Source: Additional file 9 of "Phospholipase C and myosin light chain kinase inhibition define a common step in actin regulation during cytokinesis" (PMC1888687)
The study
The authors add chemical inhibitors to living crane-fly and Drosophila melanogaster spermatocytes during division, and test what phospholipase C and myosin light chain kinase (MLCK) do in cytokinesis.

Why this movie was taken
It is the live recording of a Drosophila spermatocyte treated with ML-7, an inhibitor of MLCK and hence of myosin activation. The cell, from a third-instar larval testis, is held in a fibrin clot and perfused with Insect Ringer's buffer at room temperature (25°C). 80 µM ML-7 is added at 3 min 30 s and washed out at 4 min 55 s. Single panel, phase contrast, 100× oil objective, no fluorescent marker. In these cells mitochondria and parafusorial membranes appear dark and outline the spindle. The printed clock (hr:min:s.ms) runs from 0 to 20 min; about 241 distinct frames suggest one every 5 s (inferred). No scale bar is visible in the frames seen.

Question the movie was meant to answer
How do the shape of the cell and its cleavage furrow behave before, during and after exposure to the MLCK inhibitor?

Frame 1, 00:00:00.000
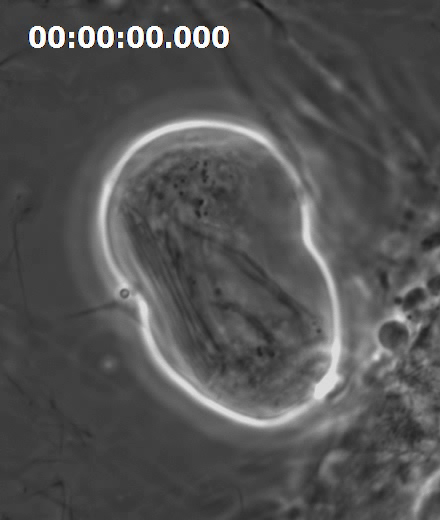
This spermatocyte, probably in meiosis I, is in early cytokinesis, before any drug. A shallow furrow has begun to pinch its equator, seen as an indentation on each flank, but the two future daughters still share one broad cytoplasm. Dark strands of mitochondria and parafusorial membranes run along the spindle from one half to the other, crossing the furrow plane, and granular cytoplasm fills both polar regions. The chromosomes cannot be picked out, so the elongated shape and furrow suggest late anaphase or telophase.

From other work, spindle microtubules direct local RhoA activation at the equator, which builds a cortical ring of actin and myosin II. Phosphorylation of the myosin regulatory light chain, by MLCK or Rho kinase, lets myosin filaments assemble and pull on actin, so the ring tightens and draws in the membrane. None of these proteins is labelled here; the furrow's shape is the only readout of their force.

ML-7 will test whether this ring needs continuing MLCK activity. If light chains are dephosphorylated quickly, ingression should stall or the furrow relax, and washout should show whether contraction can recover. The drug may also inhibit other kinases, so a stall alone would not prove MLCK's role.

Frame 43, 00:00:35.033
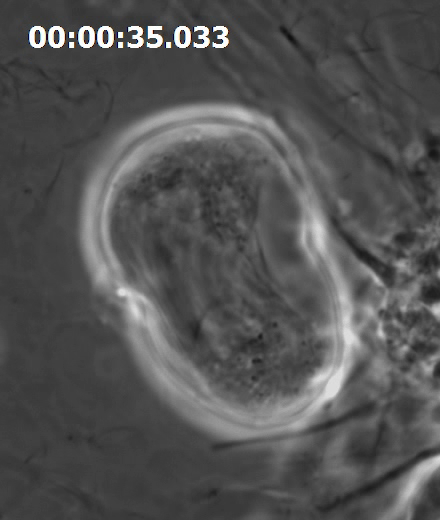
The furrow holds its position without measurable further ingression during these 35 seconds, which are still drug-free. Both flanks stay indented at the same sites and the two halves remain broadly joined. The doubled, softened cell edge and the blurring of the mitochondrial strands come from a change of focus, so they should not be read as cortical swelling or spindle breakdown.

At the new level, granular organelles fill both polar cytoplasms, while dark mitochondrial and membrane strands still run between them through the furrow plane. A smooth zone largely free of granules lies between these strands and the cortex on one flank, as it did at the start, so organelles are unevenly distributed around the spindle.

The persistent indentation fits a cortical ring that is already under tension, though shape alone cannot show active myosin. Half a minute is probably too short to judge its closing rate, so the remaining minutes before ML-7 must supply the baseline.

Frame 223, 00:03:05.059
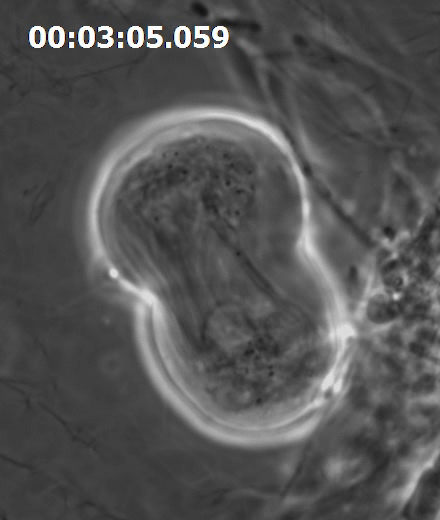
The contractile ring is working before any drug arrives: the furrow deepens steadily over these two and a half minutes, narrowing the cell's waist by roughly a tenth. Ingression is uneven. The flank facing away from the neighbouring tissue folds into a sharp notch, while the opposite flank forms a gentler concavity and the two halves round up on either side. Contact with neighbouring tissue or the fibrin clot may resist one side, but it need not be the cause: an untreated spermatocyte in this study's control recording, with no tissue beside it, also furrows first and deepest from one flank. Ring force or spindle position may simply differ around the equator.

The mitochondrial and membrane strands still run through the wide-open waist, and in sharper focus appear as straight bundles along the spindle. A pale, round area beside the strand ends in one half is probably a re-forming daughter nucleus, which would favour telophase.

This slow, progressive closure fits sustained actomyosin contraction, and supplies the baseline for ML-7, due in 25 seconds: a stall or widening would now be a departure from active ingression.

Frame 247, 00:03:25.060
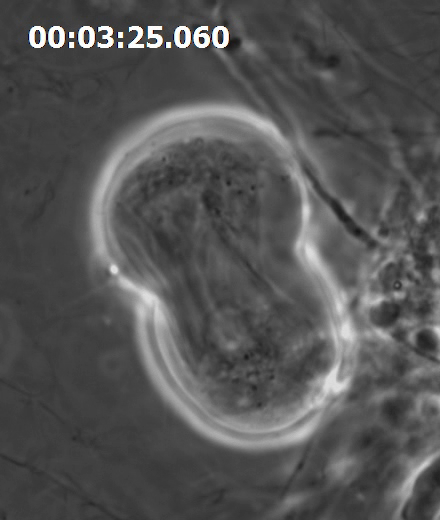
The spermatocyte is still in drug-free cytokinesis, five seconds before ML-7, and the furrow shows no clear advance over these 20 seconds. At the pace of the preceding minutes, the ring would narrow the waist by only about 2%, too little to separate from a focus shift partway through. The lack of visible closure is therefore no sign of a stall.

At the new focal level, the flank facing the neighbouring tissue also bends in at a fairly distinct angle. The uneven ingression described earlier may thus depend partly on which depth of the furrow is in view, rather than wholly on unequal ring force or resistance from the tissue.

Mitochondrial and membrane strands still cross the open waist, and the probable daughter nucleus has only lost sharpness with focus. The cell enters treatment with a partly closed furrow that has not relaxed, so the coming minutes can test whether MLCK activity is needed to keep closing it, or even to hold it in place.

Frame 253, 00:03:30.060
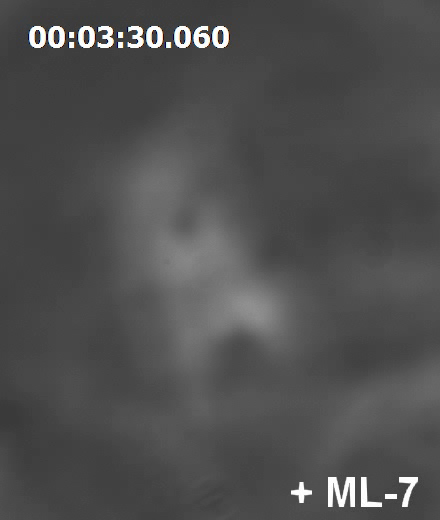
The spermatocyte now begins exposure to ML-7, but its response cannot be read: the whole field, neighbouring tissue included, is thrown out of focus, probably because perfusing the drug shifts the chamber or the focal plane. The vanished cortex, furrow and mitochondrial strands are therefore no sign of lysis or furrow collapse, and the partly closed waist seen five seconds earlier remains the best starting point for the treatment.

An immediate effect on the ring would be surprising anyway. ML-7 must first pass through the fibrin clot and cross the plasma membrane. It is known to compete with ATP at MLCK's catalytic site, so it blocks new phosphorylation of myosin light chains without removing phosphate already there. Force should then fall only as fast as myosin phosphatase strips those chains, and Rho kinase could partly offset the loss. The first refocused frames will show whether the furrow keeps closing, stalls or widens.

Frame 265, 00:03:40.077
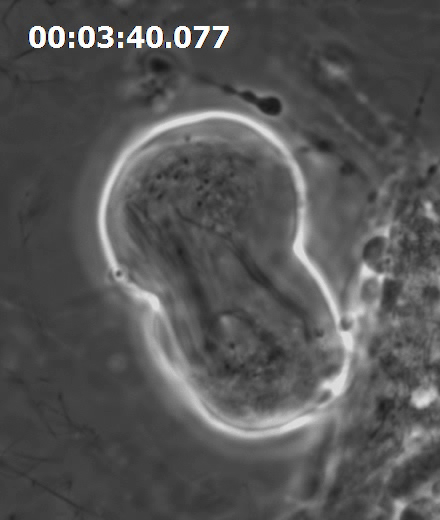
The spermatocyte has come through the first ten seconds of ML-7 intact and still furrowed, so the ring has not let go at once. With focus restored, the cortex is continuous, both flanks bend in sharply at the equator, and the waist is about three-quarters as wide as the broader half. This confirms that the blur hid the cell rather than recording damage. Ten seconds is too short to tell a stall from the slow closure seen before treatment, and the focal level may differ slightly.

The mitochondrial and membrane strands still run unbroken through the waist, and the probable daughter nucleus still sits at their ends, so the drug has not visibly disturbed the spindle's organization.

The ring probably still holds its shape because much of its myosin remains phosphorylated, or because actin crosslinks resist recoil even as force declines. Shape cannot separate these. ML-7 stays in the chamber until 4:55, so the next minute is the real test.

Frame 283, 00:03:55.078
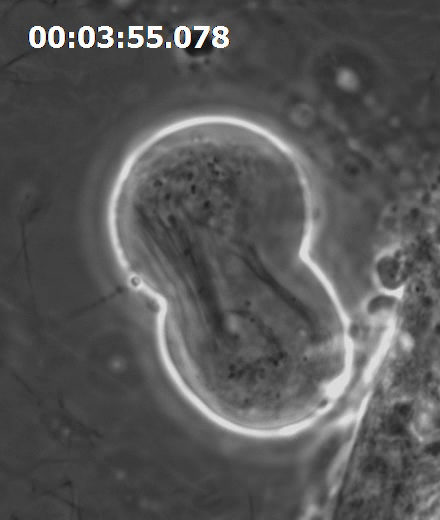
The spermatocyte keeps its furrow through the first 25 seconds of ML-7: the waist neither narrows nor widens measurably and stays about three-quarters as wide as the broader half. Both flanks remain sharply folded, so the ring has not relaxed. A stall is possible but not yet shown, since pre-drug closure would have narrowed the waist by only 1–2% in 15 seconds. The crisper outline of the half holding the probable daughter nucleus is mostly refocusing.

A clear gap now separates the cell from much of the neighbouring tissue, probably because perfusion moved the tissue, although focus contributes. The furrow keeps its shape as this gap opens, so pressing by the tissue is unlikely to be what holds it in place; tension or stiffness in the cell's own cortex is more likely.

Mitochondrial and membrane strands still span the waist, giving no sign that ML-7 has disrupted the spindle.

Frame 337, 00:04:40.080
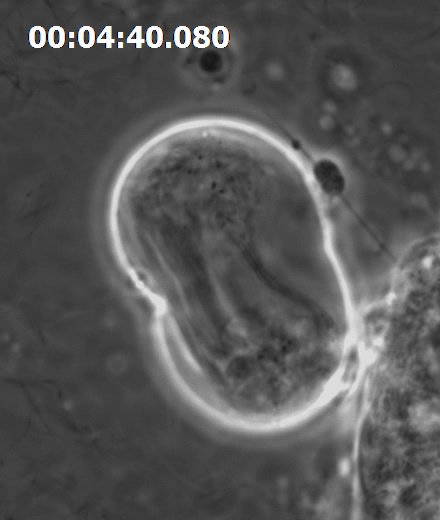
The furrow is now regressing under ML-7. After holding until about 4:00, the flank facing the tissue opens steadily from about 4:05, roughly 35 seconds into exposure, and its sharp notch is now almost flat. The waist has widened by nearly one-fifth, to just under 90% of the broader half's width, undoing about as much closure as the cell gained before treatment.

A ring whose myosin is losing light-chain phosphate would behave this way: once its pull falls below cortical tension and cytoplasmic pressure, the membrane rounds outward. The delay probably covers drug entry and dephosphorylation. The opposite flank keeps its notch but grows shallower too, perhaps yielding more slowly because of residual ring force, stiffer cortex or attachment to the clot.

Tissue has closed back onto the near pole, and a bead-bearing fibre has come to lie against the relaxing side, both just as the opening begins, so mechanical disturbance could contribute; focus alone would hardly produce so steady an opening. Mitochondrial and membrane strands still span the waist, and those nearest the relaxing cortex bow outward, so the furrow fails without obvious spindle breakdown.

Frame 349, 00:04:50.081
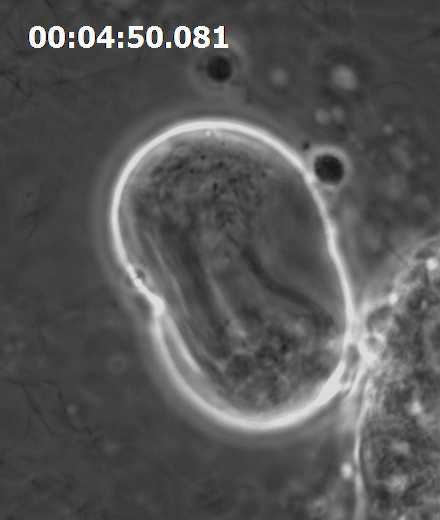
The furrow is still regressing at the end of the ML-7 exposure, and the ring now seems to be losing its hold on both sides. The waist widens by a further 2–3% in ten seconds, to about 90% of the broader half's width. The flank facing the tissue straightens further, leaving only a slight kink. The opposite flank keeps its notch, but the fold has become slightly shallower. Its persistence up to now is therefore better read as slower yielding than as full resistance.

Regression on both flanks fits a general fall in myosin force, with cortical tension and cytoplasmic pressure rounding the cell back up. The opening is smooth while the bead-bearing fibre shifts about beside the cell, so its pressure is unlikely to be the driver, though pulling at the tissue contact remains possible.

Mitochondrial and membrane strands still span the waist. Washout, due in five seconds, starts from a nearly flattened furrow, so any recovery would require renewed contraction and not just release from a stall.

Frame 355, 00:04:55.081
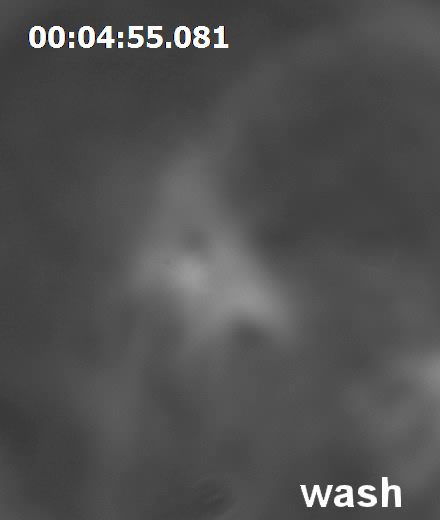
The spermatocyte now begins its release from ML-7, but its response cannot be read: the wash throws the whole field out of focus, as drug addition did. The cell came through that earlier blur intact, so the vanished cortex and strands are no evidence of lysis. The nearly flattened furrow seen five seconds ago, with its waist at about 90% of the broader half's width, is the starting point for recovery.

Because ML-7 is known to bind MLCK reversibly, its kinase activity should return as the drug diffuses out of the cell and clot. The furrow may keep opening meanwhile, since light chains must be rephosphorylated and myosin must regain its grip on equatorial actin. The spindle strands still spanned the waist before the wash, so the cue that positions the ring probably survives. Renewed ingression at the old notch would suggest a retained ring or site; a furrow elsewhere would suggest rebuilding.

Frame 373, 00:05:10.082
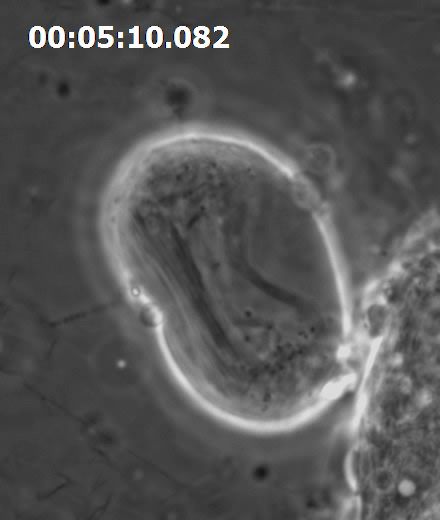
The spermatocyte emerges from the wash intact, but its furrow has regressed further rather than recovered. The waist is now nearly as wide as the two halves, and the tissue-facing flank is almost smoothly convex. The opposite flank keeps only a shallow kink. Blur hides when this last opening happened, and focal level may exaggerate it.

Fifteen seconds of washing is probably too short for ML-7 to leave the cell and for myosin to be rephosphorylated and reassembled, so cortical tension and pressure still outweigh any ring force.

The rounded bodies beside the cell are not products of this relaxation. The one by the tissue-facing flank is a bead on the nearby fibre, out of focus. Of the two at the old notch, one has sat there, at the end of a thin thread, since before the drug, and the other has been there since early in the exposure while the furrow was still deep. One pole still touches the tissue, so pulling there could contribute to the shape.

A straight mitochondrial and membrane bundle still crosses the equator, while another strand nearer the relaxed flank bows away from it. The division axis therefore survives to guide a new attempt, even though the furrow is nearly lost.

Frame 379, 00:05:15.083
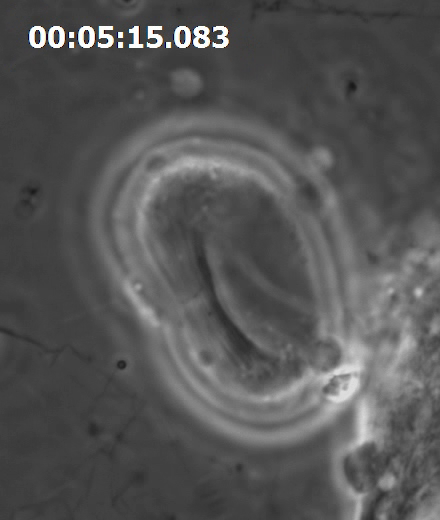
The spermatocyte shows no recovery 20 seconds into the wash: it remains a nearly smooth oval, with only a slight kink on the flank away from the tissue and a convex tissue-facing flank. A large focus shift splits the cortex into concentric fringes, so waist width cannot be measured, and these fringes are not cortical layers or swelling.

ML-7 is probably still leaving the cell and clot. Even after MLCK is freed, myosin must be rephosphorylated and gather again at the equator before the ring can outpull cortical tension, so the lack of ingression is not yet evidence against reversibility.

Mitochondrial and membrane strands still join the two halves. The dark bundle now looks curved, but a different depth is in view, so bending is unproven. The pole near the tissue is still in contact with it.

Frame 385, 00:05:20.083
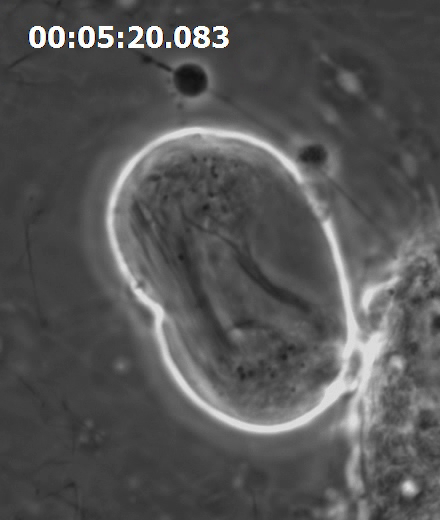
The spermatocyte is still relaxed 25 seconds into the wash, with no measurable renewed ingression. Restored focus shows an intact cortex: the tissue-facing flank is smoothly convex, and the waist is nearly as wide as the halves. The opposite flank keeps a distinct notch at the old furrow site. It looks sharper only because it is refocused, so it probably marks residual ring or stiffer cortex rather than new contraction.

Mitochondrial and membrane strands still link the two granule-filled poles but spread widely across the equator, one long bundle fairly straight and another curving toward the relaxed flank. A closing ring would normally gather such strands together; here they probably splay because nothing is compressing them. The division axis survives, so renewed ingression remains possible once MLCK activity returns.

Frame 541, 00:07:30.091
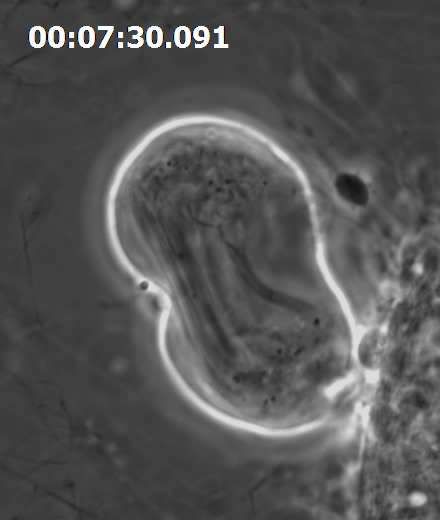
The spermatocyte is furrowing again after ML-7 washout, so the drug's block is reversible. The old notch away from the tissue deepens from about 6:20, some 85 seconds into the wash, and more than doubles in depth by 7:30. The tissue-facing flank first flattens over the same minute, then turns clearly concave by about 7:10. The waist has narrowed by roughly an eighth, to about 80% of the broader half's width, and both halves are rounding up.

The lag probably covers drug leaving the cell, then MLCK rephosphorylating myosin light chains and filaments regaining their grip on equatorial actin. Contraction resumes first at the persistent notch, which favours a retained ring or positional cue over a newly chosen site. Mitochondrial and membrane strands still span this plane, so the spindle could keep supplying that cue.

The beaded fibre slides past the cell meanwhile, yet the furrow keeps deepening after the bead moves off, so it is unlikely to be the cause. The pole stays pressed to the tissue, which may still influence the tissue-facing flank.

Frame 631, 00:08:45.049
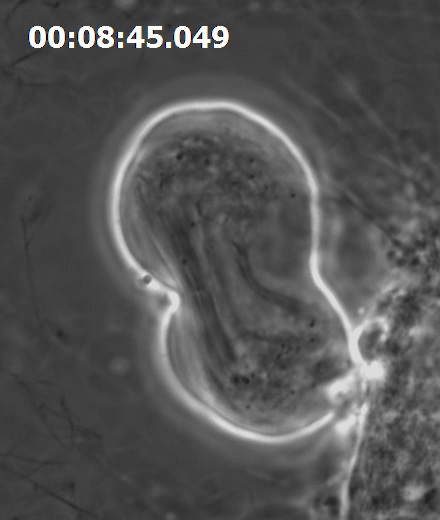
The spermatocyte's furrow keeps closing on its own after the drug is gone, and has now passed the depth it had reached before ML-7. Over 75 seconds the waist narrows by about another 12%, to roughly 70% of the broader half's width, compared with about 75% early in the exposure. That pace is at least as fast as the pre-drug closure, though a late focus shift limits precision. The inhibitor therefore left the contractile machinery usable.

Ingression is now two-sided: the older notch folds deeper, and the tissue-facing flank bends from a shallow curve into a distinct corner. The two sites face each other across the spindle's long axis, as expected if the spindle's cue still positions the ring. The cell also lengthens slightly pole to pole, probably because the tightening waist pushes cytoplasm outward.

The mitochondrial and membrane strands still run through the waist, perhaps slightly closer together but not yet tightly gathered. The small round body beside the older notch has kept its place there since before the drug, so it is probably adherent debris or clot material and not a bleb raised by the failing or recovering furrow.

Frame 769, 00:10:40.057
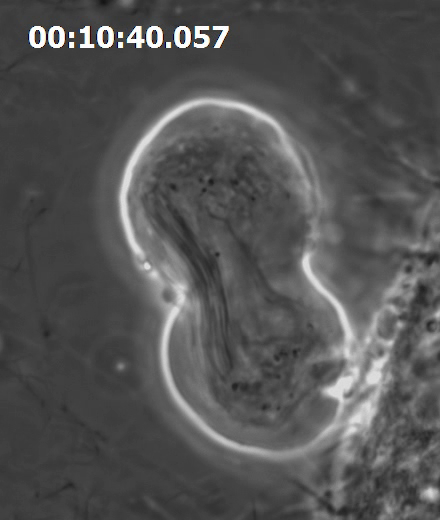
The recovered ring keeps tightening, more than four minutes after its restart: the waist narrows by about another 10% in just under two minutes, to roughly two-thirds of the broader half's width. This is slower than the preceding pace. Both flanks fold inward, the tissue-facing one now into a sharp corner.

The furrow has begun to reshape the cell's interior. The main mitochondrial and membrane bundle, fairly straight before, now bends inward beside the older notch, as expected if advancing cortex presses on it. The spindle strands remain continuous.

The far half's cortex repeatedly flattens, dents and bulges before rounding again, possibly small bleb-like yielding as contraction raises cytoplasmic pressure.

Around 10:20 the pole touching the tissue is drawn out straight, then rounds up as the tissue moves back, though bright attachments remain. The furrow does not reopen, so external pulling is unlikely to set its depth. The second small body, lodged in the older notch since the drug exposure, is now enclosed more deeply as the cortex folds around it.

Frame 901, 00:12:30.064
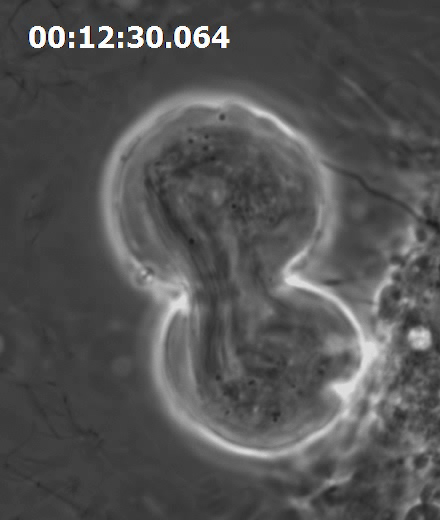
The recovered ring is now closing strongly: the waist narrows by about 20% in under two minutes, to roughly half the broader half's width, at least as fast as the preceding stretch. Most of that gain is in place by about 11:50. The tissue-facing flank does most of the moving, folding into a sharp cleft that now lies more directly opposite the older notch, so the ring plane sits closer to perpendicular to the spindle axis.

As the cortex advances, it probably compresses the spindle remnant: mitochondrial and membrane strands that were spread across the equator converge at the waist, splay again beyond it and remain continuous.

The near half is drawn into a straight-sided cone toward the tissue around 11:35, then rounds up by 12:10. Pulling may have helped that step, but the cleft keeps its depth afterward, as expected if the ring holds it. The far pole keeps bulging and denting, still consistent with pressure-driven yielding.

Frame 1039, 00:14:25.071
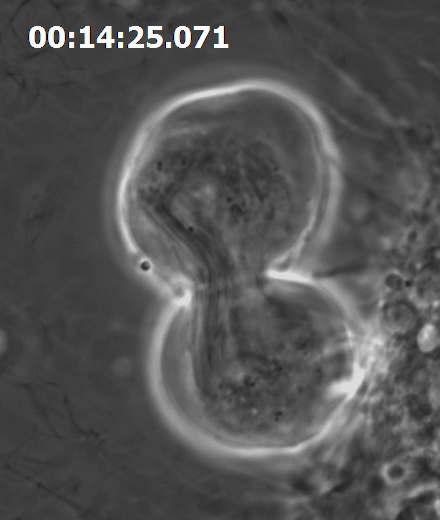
The recovered ring is still closing nine and a half minutes after washout: the waist narrows by about another fifth, to roughly 40% of the broader half's width. Closure is nearly continuous, somewhat faster after about 13:00. The tissue-facing cleft does nearly all the moving, deepening into a narrow fold, while the older notch stays put, so ingression has again become one-sided.

Meanwhile the far half swells at its pole and tissue-facing shoulder, most obviously after 13:30, while its opposite shoulder flattens. Clear cytoplasm fills the bulge and the granular organelles stay behind, as if fluid moves through a more cohesive organelle mass. In other dividing cells, polar cortex yields this way to pressure from the ring; local cortical weakening here is probable but unmeasured.

The mitochondrial and membrane bundle now kinks sharply at the waist, probably from the cleft's advance and the distortion of the far half, yet remains continuous. The daughters therefore stay broadly connected. The near half keeps its tissue contact without visibly being drawn out, so external pulling is an unlikely driver of this step.

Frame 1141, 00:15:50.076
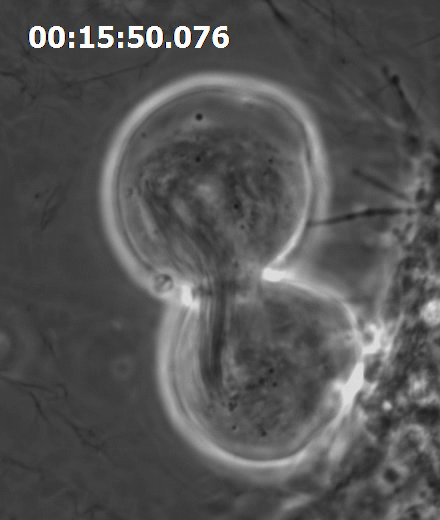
The recovered ring closes only slowly now: the waist narrows by roughly 10%, to about one-third of the broader half's width, with a focus shift around 15:05 limiting precision. Both folds hold their depth, so this is slower closure and not relaxation.

The far half, lopsided before, rounds up by about 14:50 and then stays nearly spherical. Its flattened shoulder fills out, so the earlier bulge was a temporary yielding; pressure and cortical tension have probably evened out. A clear cap persists at its pole, with the organelle mass still set back from it.

The small body beside the older notch moves closer to the fold. If attached, it may be carried by cortex flowing toward the furrow, though re-rounding of the shoulder could also shift it.

The mitochondrial and membrane bundle kinks less and looks more tightly gathered in the near half, probably as the far half rounds and the ring compresses it, with focus contributing. It still connects the daughters, so cytokinesis is incomplete.

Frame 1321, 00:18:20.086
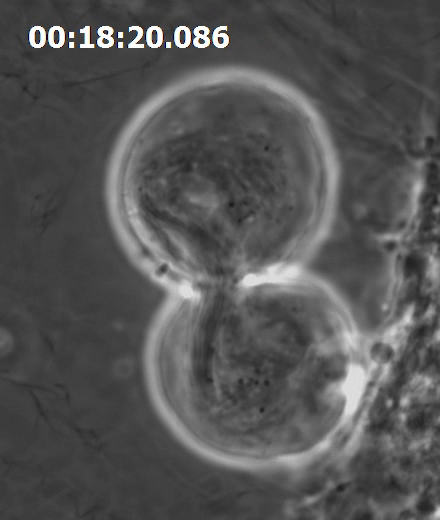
The recovered ring has resumed clear closure: the waist narrows by about a third in two and a half minutes, to between one-fifth and one-quarter of the far half's width. Closure starts at once and is fastest early, with over half the gain made by about 16:35; it then slows and is almost complete by about 18:00. The tissue-facing cleft does nearly all the moving. There the two daughters now lie close together along a lengthening fold, while the near half's once-straight shoulder rounds into a dome. Its tissue contact persists without drawing it out, so pulling still seems an unlikely driver.

The advancing cortex leaves little space around the mitochondrial and membrane bundle, which now occupies most of the waist and flares into the far half. The ring is probably compacting the spindle remnant toward a narrow bridge, and the slowing as the waist fills would fit growing resistance from it, but the daughters remain connected.

The far half flattens and bulges again from about 16:35, with clear cytoplasm filling the swollen side, then rounds by 18:20. This repeated, reversible yielding during closure further supports pressure acting on locally weaker cortex, though neither is measured.

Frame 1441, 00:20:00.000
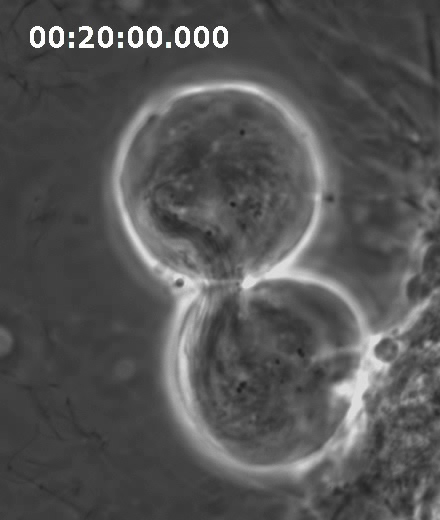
The ring holds its late constriction but has nearly stopped closing: the waist stays between one-fifth and one-quarter of the far half's width, with no measurable narrowing in 100 seconds. Both folds remain sharp, so this is a pause or an endpoint, not relaxation. The compacted spindle bundle may resist further squeezing. In *Drosophila* male germ cells, rings normally arrest as ring canals 1–2 µm wide instead of severing the daughters (PMC8870657), but a canal cannot be identified here. A faint line crosses the waist from about 19:10, sharpest at 20:00; it is probably furrow membrane lying above or below the focal plane, since a similar line crosses the open furrow of an untreated spermatocyte, and does not show separation.

The small body slides into the older notch by about 19:10 and stops there, while the far half flattens, bulges and rounds again. Cortex flowing toward the furrow could carry it, but the change in the shoulder's shape could also tip it in.

Mitochondrial and membrane strands still join the daughters, so separation is not seen. Overall, the furrow advanced before ML-7, regressed during exposure and recovered after washout, consistent with a continuing need for MLCK activity, although off-target inhibition remains possible.

